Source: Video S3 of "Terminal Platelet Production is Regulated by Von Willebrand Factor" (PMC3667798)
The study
The authors perfuse washed platelets from human or mouse blood through glass microchannels coated with von Willebrand factor (VWF), an adhesive blood protein, at a high shear rate, and film them to study the last steps of platelet production. Platelets are thought to arise from megakaryocytes via intermediates called proplatelets.

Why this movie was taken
It shows platelets from a healthy volunteer, the human control. Platelets were perfused at 1800 s−1, for 18 min according to the caption. It is a single greyscale field with no fluorescent marker, filmed at 40X magnification with a fixed stage. Images were recorded at 0.25 per second (one every 4 s) and the movie was made to play at 10 images per second (about 40-fold acceleration); in this file each image appears about twice. No clock is visible in the first and last frames, and the exact start time is not given. Scale bar 20 µm. The paper does not identify the large blurred dark patches.

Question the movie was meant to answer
What shapes do human platelets have on a VWF surface under high shear, and how do individual platelets behave over time?

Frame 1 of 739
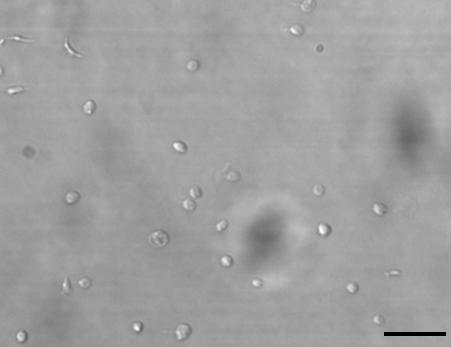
These are washed human platelets, anucleate fragments of megakaryocytes, sitting on immobilized VWF while buffer flows over them. From other work, the platelet receptor GPIb-IX-V grips the A1 domain of VWF, which supports tethering and translocation but not firm adhesion, and translocating platelets change shape with shear, drawing membrane tethers at low rates and rounding up at higher ones (PMC4284388). Signalling through GPIb, and integrin αIIbβ3 if it becomes active, can make the hold firmer. A marginal band of microtubules normally keeps a resting platelet discoid. The experiment asks whether sustained adhesion and drag reshape mature platelets, perhaps into proplatelet-like forms.

Adhesion is already under way, with about 29 platelets scattered mostly as single cells. Most are compact, rounded or oval, about 4–5 µm across; one granular cell reaches about 7 µm. Several carry a fine thread, probably a membrane tether to a VWF anchor. A minority are narrow rods or bent spindles up to about 10 µm long with tapered ends, so shape already varies. A faint, empty-looking outline about 7 µm wide already lies on the surface, and a pale platelet sits against a faint streak; both could be membrane left by, or belonging to, flattened platelets. One frame cannot show whether the slender cells elongated here or arrived that way, or whether any cell is rolling, sliding or fixed.

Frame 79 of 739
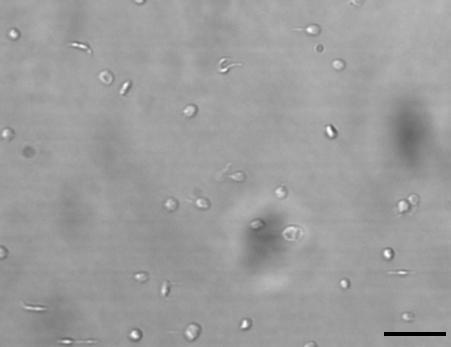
Shear is carrying the platelets over VWF at very different speeds, as expected if GPIb–VWF bonds break and reform rather than hold permanently. Over roughly two minutes, compact platelets travel downstream while others stay nearly fixed. One moves about 50 µm, alternating between face-on and edge-on profiles, so it is probably flipping as a disc. The large granular cell covers about 43 µm, most of it early, then almost stops, presumably as its bonds strengthen. Another platelet stops early at the faint outline and a second joins it.

Drag also stretches attached cells. One platelet's upstream thread lengthens while its body shifts only a few micrometres, and the pale platelet beside the faint streak draws out into a teardrop whose neck points back to it, which supports tethers being pulled from anchored membrane. A small rod's visible length grows from about 5 to 9 µm almost in place, but its bright body stays about the same; thin tips appear at both ends, so a drawn-out tether or a turn into focus fits better than a lengthening body.

The longest cell curls into a hook, passes its slower neighbour, straightens to about 14 µm, then folds again with a swollen segment. This proplatelet-like form is therefore flexible and mobile. Bending by flow could explain it; whether microtubules also rearrange is not visible here.

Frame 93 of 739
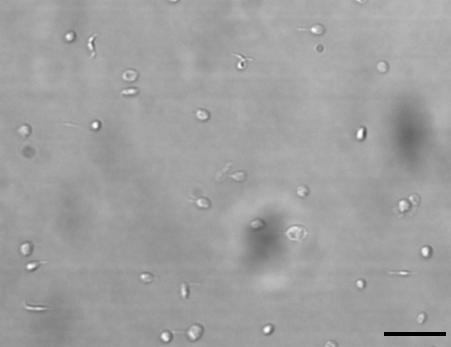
The platelets keep exchanging weak, reversible holds on VWF, and over about half a minute contact between them rarely becomes aggregation. A compact platelet runs into a nearly fixed, tailed neighbour and is gone seconds later, while the neighbour stays, so it probably detached into the flow. Another enters with a fast run of roughly 25 µm in one 4 s step, then advances only about 5 µm in the next with a fine thread about 10 µm long behind it. The thread's upstream end slides about 7 µm over that second step, so it is not a firm anchor; contacts under the cell body probably did more of the braking.

The folded proplatelet-like cell closes into a ring about 5 µm across, holds it for several images, then opens into a small loop with two arms, all within about 5 µm of travel. Flow alone could wind it around an attachment point, though a bent microtubule bundle might favour the ring. A nearby bent rod swings crosswise to flow, so slender platelets pivot on few attachments. The granular cell creeps only about 1 µm, supporting firmer adhesion.

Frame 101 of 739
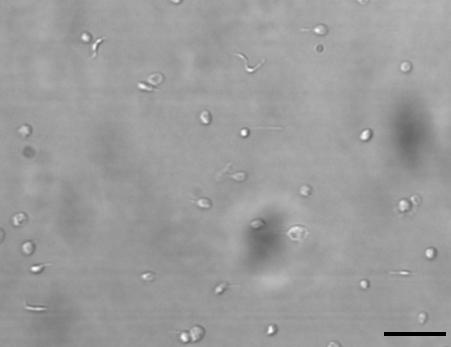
Platelets held by few bonds stay mobile and flexible, while better anchored neighbours barely move. Over about 16 s, the looped proplatelet-like cell unwinds into a wavy strand about 14 µm long. Its upstream end hardly shifts as the free arm swings downstream, so drag pulling against a local anchor probably opened the loop. This favours reversible, flow-driven folding over a stable microtubule ring, though microtubules are not visible.

The small threaded platelet covers nearly 50 µm, and its 10 µm thread switches from upstream to downstream of the body within the first 4 s. The thread probably had no lasting anchor and now streams ahead, so it is not braking the cell. A short rod carrying a downstream thread also advances about 12 µm, so not every thread here is an upstream tether.

A disc overtakes its spindle neighbour after the spindle had moved ahead, suggesting independent stop-and-go bonding. Elsewhere, a compact platelet slides up against a larger one; lasting adhesion between them is not yet shown.

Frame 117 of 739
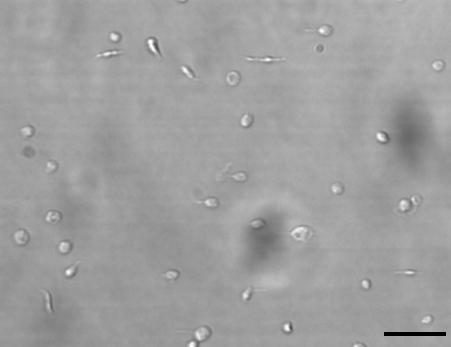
The drag is now drawing slender platelets out of their bends while loosely bound cells roll or skip past. Over about half a minute the V-shaped proplatelet-like cell opens into a straight strand lying along the flow, with a swollen middle and tapered ends. It is still about 13–14 µm long, so it unfolded rather than grew, and its upstream end slid roughly 4 µm, so its anchor is not permanent. The neighbouring bent spindle likewise straightens into a knobbly rod about 9 µm long.

Flow alignment is not universal: another rod swings crosswise, and a teardrop cell pivots with its thread still downstream, probably around a few attachment points. A newly arrived tapered cell covers over 40 µm in about 16 s, reorienting as it passes slower cells.

The compact platelet touching a larger neighbour slips around its side, consistent with weak contact. The granular cell again creeps only about 1 µm.

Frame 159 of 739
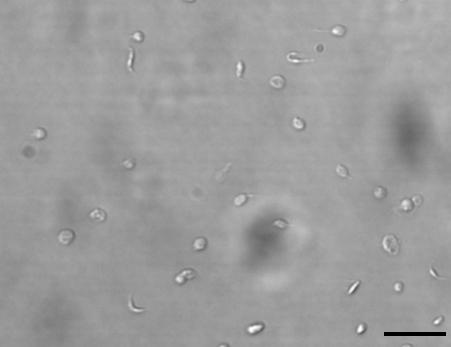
Slender platelets are now refolding after flow had straightened them, so alignment with flow is only one passing state of weakly held, flexible cells. Over about 84 s, the 13 µm proplatelet-like strand stays straight for roughly the first half, then its upstream end curls into a hook as the cell advances about 11 µm. That end probably lost its VWF bonds and was swept around an attachment farther along the strand. The knobbly rod swings crosswise, and two other rods fold into V shapes.

The pale teardrop platelet parts from the faint streak early in the interval: its neck vanishes within one 4 s step, it jumps about 4–5 µm, and it then travels about 30 µm downstream while the streak stays put unchanged. Its hold there, probably a drawn-out tether, failed at once. A tailed platelet, nearly fixed for most of the interval, likewise jumps about 8 µm and its thread flips downstream. A large granular cell travels nearly 30 µm before slowing, so its hold is reversible too.

A teardrop platelet catches a slower one, making a two-lobed pair by collision rather than division. The earlier touching pair stays together, weakening my reading of weak contact, though each could simply be held separately by VWF.

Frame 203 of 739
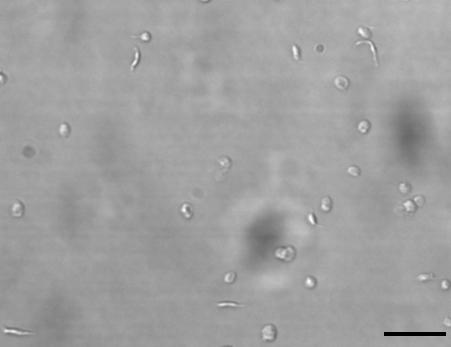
The VWF surface is letting platelets go in bursts, as expected when a few GPIb bonds fail together after a long hold. Over about 88 s, two tailed platelets creep for most of the interval, then jump several micrometres late on. One upstream thread flips downstream; the other cell loses its visible tail, supporting tether release. Another platelet creeps under 3 µm while its thread lengthens from a nearly fixed upstream end, so this tether is still being drawn out. The large granular cell leaves the field after speeding up.

The proplatelet-like cell first closes its hook into another ring about 5 µm across, then opens within about half a minute, lies straight for several images and bends crosswise, advancing about 20 µm overall. A smaller V-shaped rod likewise bends and reopens before aligning with flow, which favours drag around shifting attachments over lasting cytoskeletal remodelling.

The two-lobed pair separates into cells about 25 µm apart, confirming that it was a transient collision. A new two-lobed profile probably formed when a fast round platelet caught a compact one. The older touching pair remains nearly fixed.

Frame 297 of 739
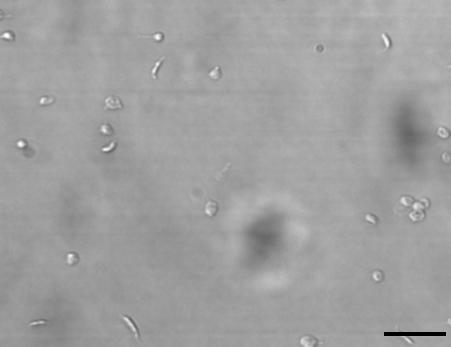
The VWF-bound platelets are now forming a small local cluster, while nearly all their neighbours stay single and mobile. Over about three minutes, one platelet touches the long-lived pair and slips past it, but two later arrivals stop around it. The resulting four-cell group holds for at least a minute. It sits around the faint outline that was on the surface before any of these cells, and the newcomers come to rest at its edges. A locally stickier patch, such as a flattened platelet or left-behind membrane, is therefore a good candidate for what stops them; bonds between cells, perhaps GPIb–VWF or activated αIIbβ3, could still add to it. The earlier two-lobed profile resolves into a single platelet, so that contact was probably brief.

The proplatelet-like cell straightens along flow, folds into a hook, reopens and leaves the field without obvious growth or division. Another slender cell swings crosswise, realigns and swings again while advancing about 36 µm, further evidence of flow-driven flexing. The tailed platelet creeps only about 4 µm as its upstream thread lengthens, consistent with continued tether extraction. A round platelet pauses beside the faint fixed streak and moves on; the streak was there before it came and is unchanged after it leaves, so this cell did not make it.

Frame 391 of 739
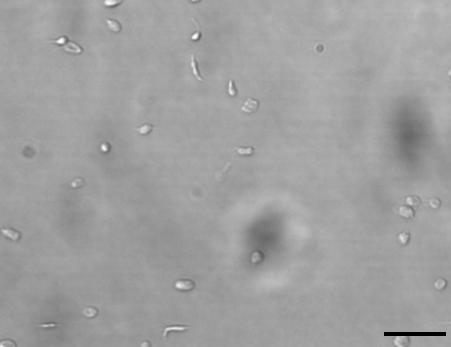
The platelets show that their small cluster was temporary: the group briefly gains arrivals, then loses members, and now only two cells touch, with a third a few micrometres downstream. One of the touching pair is a newcomer that came to rest over the faint outline only late in the interval. Members leave yet fresh cells keep stopping at the same place, which weakens my suggestion of lasting platelet–platelet bonds and favours a local patch that catches passing cells, each held separately and reversibly.

Bond turnover also sets each cell's pace. A large granular platelet covers about 44 µm in three minutes but slows steadily, presumably as its adhesion strengthens. The tailed platelet does the reverse, creeping about 5 µm, then jumping about 7 µm as its thread swings crosswise, probably after its upstream anchor slipped.

A slender platelet lies along flow for about a minute, then bends crosswise as a compact platelet brushes past, so collision may have helped turn it. Another, about 10 µm long, folds into an L and keeps that bend for about 90 s while barely moving. A persistent anchor could hold it, though a stiffened cytoskeleton remains possible. Neither visibly lengthens or divides.

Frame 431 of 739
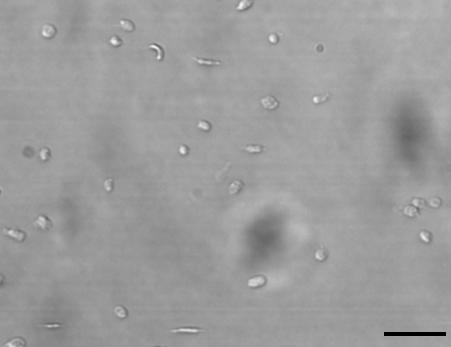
The platelets are again trading shape and speed as their VWF bonds turn over, over about 80 s. The L-shaped platelet gradually opens into a straight strand about 11 µm long, so its long-held bend was reversible and a stiffened cytoskeleton becomes less likely. Its crosswise slender neighbour swings parallel to flow within about 25 s and stays there.

An oval platelet travels about 27 µm, turning crosswise once, and ends as a crescent. It may be a disc tipped on edge and bent by drag, or a looped slender cell that opened. Two tailed platelets lose their visible threads as they advance roughly 18 and 25 µm, consistent with tether release.

The granular cell jumps about 4 µm as a teardrop platelet brushes it, then almost stops, while the teardrop slips on. A newcomer contacts a nearly fixed rod, passes it, then arrests nearby with an irregular outline, possibly firmer adhesion with small protrusions. The touching pair creeps up to its downstream neighbour, without evident fusion.

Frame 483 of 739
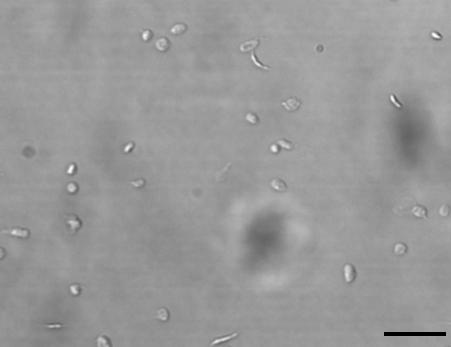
The platelets keep losing and regaining holds on VWF over about 104 s, so neither arrest nor a settled shape lasts. The irregular platelet near the fixed rod creeps, then tips edge-on and jumps downstream late, weakening my earlier reading of firm adhesion. The granular cell advances about 4 µm in one step, then nearly stops, with a short point now upstream that suggests a stretched attachment.

The crescent reappears as an oval with a continuous rim, which favours a tipped, curved disc over an opened loop, and catches its slender neighbour. That neighbour bends, swings crosswise and bends again; the previously straight strand also tilts and curves late.

A teardrop platelet passes through a two-lobed form, then becomes a thin, bent profile without evident division. A barbell-like, proplatelet-type cell is possible, but a brief collision or rotation could explain it.

The touching group loses a member, again arguing against stable aggregation. As the remaining cell slides toward its downstream edge, the faint outline that lay beneath the group all along is uncovered upstream; it has not been left by this cell.

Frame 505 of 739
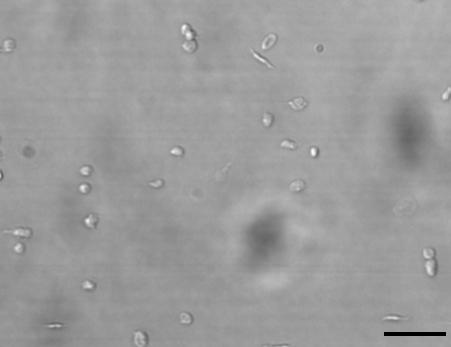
The platelets are again exchanging short-lived VWF bonds, over about 44 s. The remaining member of the small cluster slides downstream within the first 8 s and both it and its neighbour soon leave, exposing the faint outline, about 7 µm across and fixed. The outline looks as it did before the first of these cells arrived, so it is not a trace of their departure. A flattened, spread platelet or membrane left by an earlier cell could form it, and it would explain why cells stopped here.

A compact platelet contacts a nearly fixed, tapered rod, swings around it and continues about 8 µm beyond, so that contact was weak. An oval cell travels roughly 26 µm, broadening briefly as it probably flips face-on, then meets a slower round platelet.

The thin, bent cell becomes a teardrop or two-lobed form again with no second cell nearby, favouring rotation of one deformable platelet over collision. The curved slender cell stays bent for about 30 s, then straightens almost in place as its oval neighbour moves off; released contact or drag could explain this. The granular cell creeps only about 2 µm.

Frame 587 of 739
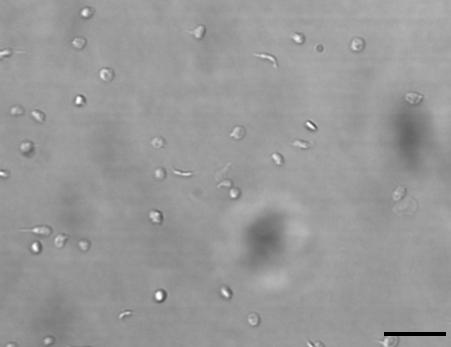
The platelets again show that a long hold on VWF can end abruptly, over about 164 s. The granular cell, which I had thought was strengthening its adhesion, travels roughly 37 µm, so that arrest was reversible. An irregular platelet creeps about 3 µm for two-thirds of the interval, then accelerates over nearly 20 µm as its thread flips from upstream to downstream, consistent with tether release. The tailed platelet's thread lengthens from an almost fixed end until another cell bumps into it; that end then slips about 3 µm downstream, so collision may have loosened the anchor.

The slender cell stays almost in place yet curves, its downstream end turning across flow, while several platelets brush past. The teardrop cell thins into a crescent and is overtaken by a compact platelet, without evident division. A stacked group scatters, leaving one member nearly fixed with a new upstream point.

The faint outline neither moves nor visibly changes size, and a slow platelet now rests against it; residual membrane and a spread platelet remain equally plausible.

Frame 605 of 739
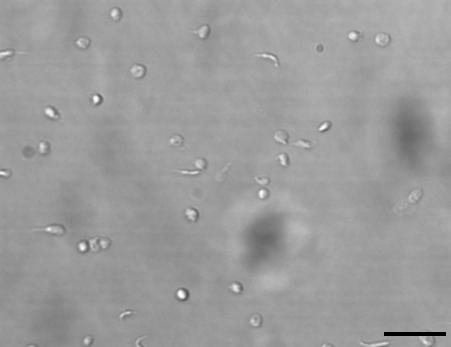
The platelets bump, pass and part as their VWF bonds turn over, over about 36 s. The crescent and its compact neighbour merge into a comma-like, two-lobed profile for several images, then separate side by side about 9 µm downstream. This was contact between two cells rather than division, so two-lobed outlines here need tracking before being called barbell proplatelets. Another compact platelet meets the slender rod's upstream end and slips along its side, while the rod moves only 2–3 µm.

A teardrop platelet advances about 14 µm as its point swings from upstream to downstream, probably after that attachment failed. The tailed platelet slides about 4 µm with its thread length unchanged, so its anchor is slipping rather than more membrane being drawn out. Three platelets of unequal speed line up in contact.

The platelet resting against the faint outline slides along it, from its upstream edge to its downstream edge, and then slows there, covering part of it. The uncovered part keeps its place and shape, so the outline is not being stretched, and the platelet again seems held by what lies at this site.

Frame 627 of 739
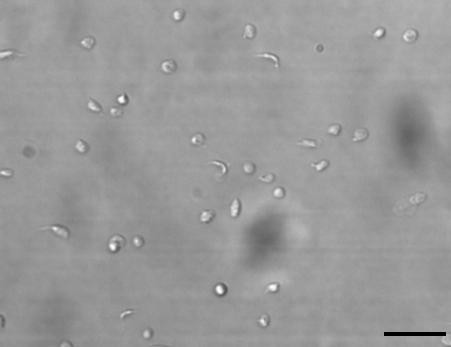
The platelets continue to be held by VWF bonds that fail at different moments, over about 44 s. The slender rod creeps roughly 4 µm while staying straight, then within the last 8 s jumps farther and curls into a hook around the faint fixed streak. Its upstream attachment probably slipped while its downstream end snagged, so the bend looks mechanical. The longer curved cell, in contrast, keeps its bend almost in place.

A new platelet covers about 64 µm, turning edge-on and lengthwise as it skips past slower cells. The aligned trio breaks up: its leader advances about 11 µm and ends about 7 µm clear of the rear two, which now overlap. A large teardrop also rests against an oval cell, then leaves it.

One platelet becomes a two-lobed profile, then two separate cells. The second lobe appears at its upstream end between two consecutive images, and each product is nearly as large as the original, so a fast arrival that caught up from upstream is likelier than division.

The faint outline farther downstream still borders its platelet.

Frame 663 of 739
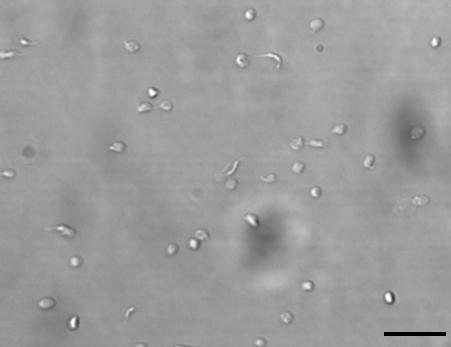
The slender rod's hook was short-lived, which supports my reading that drag bent it around a snag. Within about 12 s its upstream arm swings over and downstream, leaving a slightly wavy strand about 9 µm long. It then holds an oblique angle for about a minute, one end still at the faint fixed structure. Its former upstream VWF bonds probably failed while the snag held. The longer curved cell keeps its bend almost in place.

Elsewhere, bond turnover produces stop-and-go motion. A teardrop platelet barely moves for about 36 s, then turns crosswise and advances roughly 15 µm, as if its tail's anchor let go. Another platelet tumbles about 55 µm, overtaking a slower neighbour.

Contacts last longer than one pass but still fail: a round platelet sits against a nearly fixed crescent for about 24 s, then moves on, and an oval platelet rests beside the faint outline before leaving. The outline and its neighbour remain. No platelet visibly divides.

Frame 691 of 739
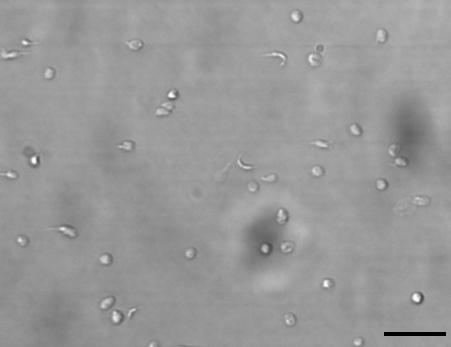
The slender rod has broken free of its snag, so that hold on the surface was reversible too. Over about 56 s its oblique body swings more crosswise, then shifts a few micrometres downstream and curls into a crescent, where it settles. The faint streak it had hooked on reappears behind it, in the place and shape it had before the rod arrived, so the rod did not leave it; it acts as a fixed catching point, as the other outline, also unchanged, seems to.

A teardrop platelet does the reverse of tether release: its thread swings from downstream to upstream as it advances about 10 µm, and the cell then stops for the last half-minute, as if the tip had found a new VWF anchor.

A round platelet lodges in the bend of the long curved cell for roughly 20 s before slipping on, yet that cell keeps its shape and moves under 2 µm, so its anchors withstand the contact. Another platelet briefly makes a bent profile with a short rod, then passes it. An oval disc tips edge-on and momentarily looks like a rod, so not every slender profile means elongation.

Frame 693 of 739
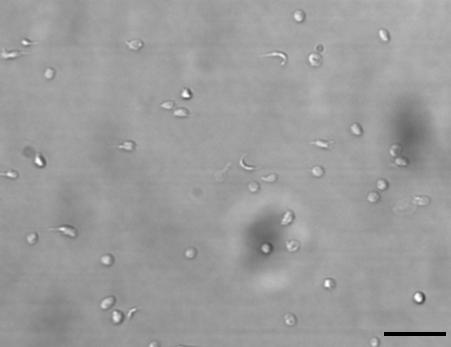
The platelets show how unevenly VWF bonds fail even over a single 4 s step. In a group of three, two cells advance roughly 4 and 6 µm while the third barely moves, so two that had been pressed together come apart. The one left behind tapers to a point upstream, as expected if drag pulls it against a local attachment. Their contact was again weaker than the hold on the surface, or was never a true bond.

A round platelet appears near the faint outline with no obvious source close by, so it probably arrived in fast flow and was caught by GPIb within these seconds. A granular platelet pivots obliquely while shifting under 2 µm, consistent with rotation around few attachments.

The crescent, the long curved cell, the faint thread and the outline hardly change, so their shapes outlast this burst of movement.

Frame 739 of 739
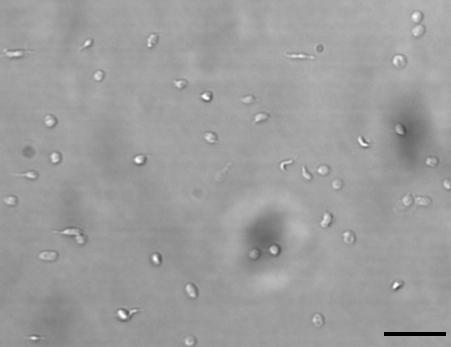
The platelets end the recording still forming and losing holds on VWF. The long curved cell straightens along flow within about 16 s, then creeps roughly 8 µm downstream, so the bend I credited to firm anchors was temporary. Over these 92 s the crescent opens, swings oblique and folds into a hook about 13 µm on, whereas a tailed rod curls into a compact crescent over a similar distance. Shape therefore changes both ways with no obvious growth, which fits drag acting around shifting attachments; cytoskeletal remodelling cannot be excluded.

The granular cell holds for about 45 s, then jumps roughly 11 µm within 16 s, probably as its bonds fail together. A round platelet stays beside the unchanged faint outline for about a minute, and others come to rest against neighbours, but stable aggregation is unproven.

Across the sampled film, human platelets range from discs to tailed and proplatelet-like forms, yet I see no convincing division.

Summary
Washed platelets are caught and released by VWF, probably through short-lived GPIb–VWF bonds, so drag moves and deforms them whenever attachments fail unevenly. At the stated 4 s per image the film lasts about 25 min, but the caption says 18; if 18 is right, every duration here is about a quarter too long.

At the start, about 29 platelets are scattered, mostly compact and single, with some rods and tailed cells. Between 2.6 and 5 min, a proplatelet-like cell about 14 µm long hooks, closes into a ring, reopens, straightens and hooks again, with no clear gain in length. Near 4 min a pale teardrop platelet breaks away from a faint fixed streak. By 10 min, four platelets group around a faint outline that was already on the surface; by 13 min only two still touch. From 14 to 21 min, cells alternate long creeps with jumps of up to tens of micrometres, while threads lengthen, flip or disappear. Around 21–23 min, a rod hooks on the streak, swings free and curls. The number of platelets falls to roughly 25 near 10–12 min, then climbs to about 43 at the end, so capture exceeds loss only in the later part. Stable aggregation is not evident.

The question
Human platelets here are mainly discs and ovals, with teardrops, tailed cells, rods, crescents, V or L shapes and proplatelet-like strands with a swollen middle (frames 1, 159, 431, 627, 739). Individuals roll, flip, creep, stop and restart, and the slender ones bend and straighten repeatedly (frames 79–203, 627–739). The movie answers the question clearly for shape and motion.

It answers only partly for what the forms mean. One small rod looked twice as long by frame 79, but only its thin tips grew while its bright body did not; most later changes were folding. Two-lobed profiles that could be followed were often collisions (frames 203, 605, 613–627), though one cell turned two-lobed with no neighbour (frames 469–505). I saw no convincing division.

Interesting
1. A faint streak and a faint 7 µm outline are both present in frame 1 and keep their place and shape to the end. The cells that later sat on them did not create them, at least not within the film. The four-cell group assembled at the outline, later platelets stopped there, and the rod snagged on the streak, so these may be catching sites: flattened platelets, or membrane left by earlier ones. Confidence: high that they pre-exist and persist, moderate that they catch cells, low on identity. Test: membrane dye, CD41 and actin staining, then map arrests against them.

2. Slender platelets bend and recover within tens of seconds. This suggests flexible cells bending around shifting anchors. Confidence: moderate. Test: stop or reverse flow; image labelled tubulin with and without microtubule drugs.

3. Threads lengthen, then flip as cells jump, suggesting membrane tethers that set stop-and-go motion for some cells; at least one thread slid along without holding its cell. Confidence: moderate. Test: faster membrane imaging with GPIb or αIIbβ3 blockade, varying shear and VWF density.

